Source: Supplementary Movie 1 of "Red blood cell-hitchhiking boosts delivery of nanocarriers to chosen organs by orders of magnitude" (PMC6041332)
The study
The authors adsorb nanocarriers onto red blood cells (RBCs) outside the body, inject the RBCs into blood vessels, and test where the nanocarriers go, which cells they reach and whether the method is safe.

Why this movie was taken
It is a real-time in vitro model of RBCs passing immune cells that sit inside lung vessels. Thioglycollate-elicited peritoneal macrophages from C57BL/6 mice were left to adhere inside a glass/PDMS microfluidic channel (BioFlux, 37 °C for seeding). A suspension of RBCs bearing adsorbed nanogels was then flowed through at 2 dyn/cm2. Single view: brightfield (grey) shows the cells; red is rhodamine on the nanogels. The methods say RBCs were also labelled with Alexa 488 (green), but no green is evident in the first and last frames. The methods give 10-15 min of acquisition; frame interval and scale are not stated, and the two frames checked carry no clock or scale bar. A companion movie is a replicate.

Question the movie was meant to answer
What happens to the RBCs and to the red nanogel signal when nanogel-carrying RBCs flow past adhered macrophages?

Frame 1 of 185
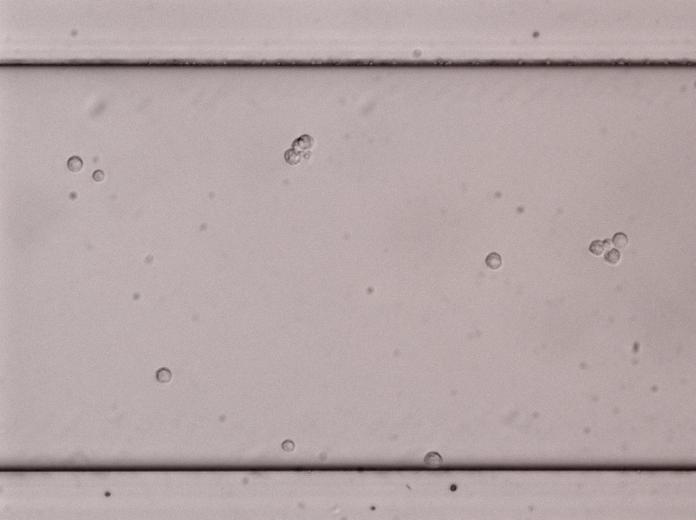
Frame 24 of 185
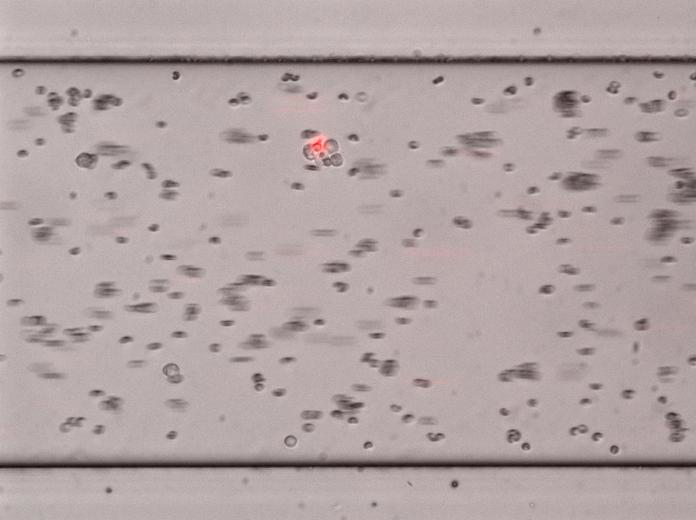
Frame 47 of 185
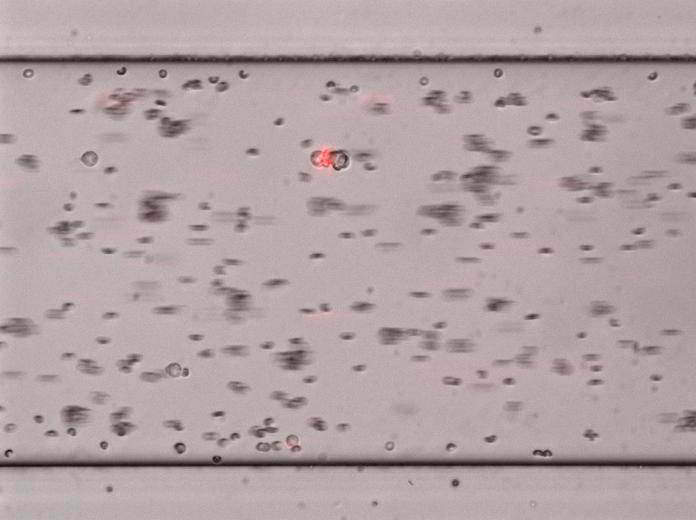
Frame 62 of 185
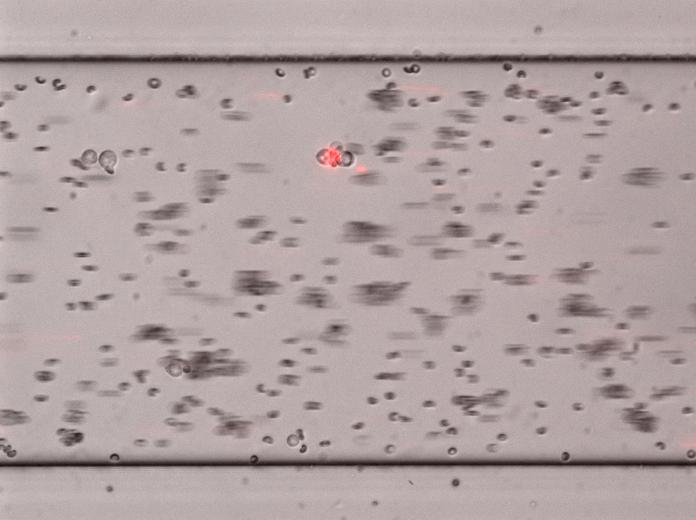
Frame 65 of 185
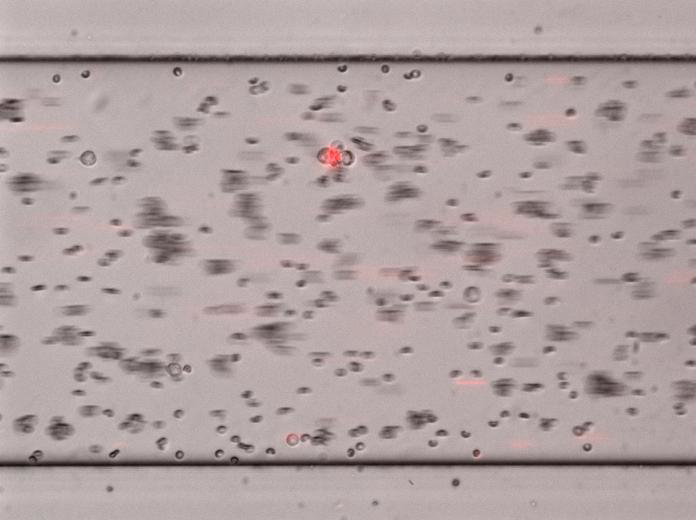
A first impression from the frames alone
The cluster gains nearly all of its nanogel in one step, as a packet. Seen: the cluster has no rhodamine at 16. By the notes, a dense red cell group sweeps over it at 17, and at 18 bright rhodamine sits in its crevice with a pointed fragment and a red-cell-sized ring. Later waves of carriers add no clear signal. Inference: gradual stripping from many passing red cells predicts a slow rise shared between macrophages, whereas a single step fits capture of a clump of carriers, a ruptured carrier or a nanogel aggregate. Delivery would then depend on rare quantal events rather than the average load per red cell. This is one event in one cluster.

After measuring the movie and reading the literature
One bright packet lights up a macrophage cluster
In one of two movies a macrophage cluster got about 85% of its peak red drug-carrier signal between two frames, probably by catching one unusually bright body; in the replicate the signal built up over many frames, with the largest step worth about 44%.

The general claim comes first, because it failed its only available test: a dominant single step occurs in 1 of 2 clusters, and the one replicate does not repeat it. What the packet was is also untested, since no red-cell membrane signal is visible.

The step itself is real. In movie 1 the cluster's red is zero in frames 6-17 and 33,553 at frame 18, 85% of its later peak. Background brightness and wall position are steady across it. Later rises are small, at most about 7,300 over eight frames, and not kept. Clipped pixels may hide some later gain. One isolated macrophage shows a slight slow gain; three show none.

The suggested source needs correcting. The dense red-cell group over the cluster at frame 17 shows no red there. That frame does contain a compact red body upstream in the cluster's lane, integral 32,571. It is the brightest of 12 such bodies, three times the next. I infer that this was the packet; it cannot be followed between frames, and both objects are clipped, so the brightness match is approximate.

Dark material and a pointed piece arrive with the red. In the slow closing frames, red seems free of cells until the cell image is shifted downstream, consistent with a delay between exposures. With a shift fitted to each size class, red per cell pixel is 3.21 in the largest groups against 0.84 in a flipped control, but 0.86 against 0.66 in the smallest class. Load is thus uneven and lies mainly on groups, in this movie. However, 37-59% of that red stays unassigned, so a pure nanogel aggregate, about 20% likely, is not excluded. A loaded red cell, fragment or small clump is my preferred reading, at about 70%.

Movie 2's cluster takes about 130 frames to reach about 30,000. Its largest step, 44% of the final level, comes when a red-rimmed, red-cell-sized body lodges at frame 134. Smaller steps there are close to the noise. Captures of uneven size fit both movies, but one packet dominating fits only the first.

The paper reports that macrophages grab the carriers, and Fig. 3c plots only overall gain. It reports no significant agglutination by nanogels. Uneven loading of red cells is already known for other particles (PMC9287723). What remains new is the timing of one capture: a modest warning that a single event can dominate an endpoint reading in this assay.

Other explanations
1) Gradual stripping from many red cells, for the movie 1 gain: under 5%; zero for 12 frames, then 33.5k in one. It stays open for much of movie 2, where most of the cluster gain (56%) lies outside the largest step.
2) Nanogel aggregate without a red cell: about 20%. For: very bright, irregular, pointed; part of the red in slow flow is unassigned to cells. Against: dark material arrives with it, and most or half of mobile red tracks cells after the shift.
3) Ruptured carrier or ghost releasing gel: about 5-10%; not separable from the best explanation without membrane dye.
4) The dense group at frame 17 delivered it: about 15% (overlaps the others, as it concerns the source). It overlies the cluster, but no red shows there in that frame's red exposure. Unseen bodies pass between frames, so neither source is proven.
5) Display threshold or saturation making a ramp look like a step: under 5% for the step; red streaks far fainter than the packet are rendered. Clipping does weaken the claim of no later gain.
6) Splice, focus or drift: under 2%.

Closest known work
PMC6041332 (opened, source): nearest; same assay and the same capture, reported as overall gain. PMC9287723 (opened, passages): only a fraction of RBCs carry PLGA particles at low ratios, uneven distribution inferred, agglutination at some high loadings; different particle, no macrophage capture under flow. PMC5785499 (opened, passages): nanogels on mouse RBCs without significant agglutination; mean load only. PMC3022012 (abstract only): antibody-bound antigen passes to macrophages in puncta; different cargo. Left as new: the time course of one capture, and red concentrated on multi-cell groups in one movie. Searches returned no paper on stepwise macrophage gain from RBC-borne carriers; the searches cover titles and abstracts only.

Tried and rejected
Free nanogel flocs: 37-72% of red blobs in frames 178-185 first seemed off cells; mostly a channel timing offset, though 37-59% of red remains unassigned. One common shift for all cells: replaced by size-specific shifts, which left single cells barely above null. Fast-flow channel offset: no consistent shift. Isolated-macrophage coordinates in a check were wrong; redone in a check. Green label: no sizeable green signal. Not runnable: free-nanogel control, membrane dye, frame timing.

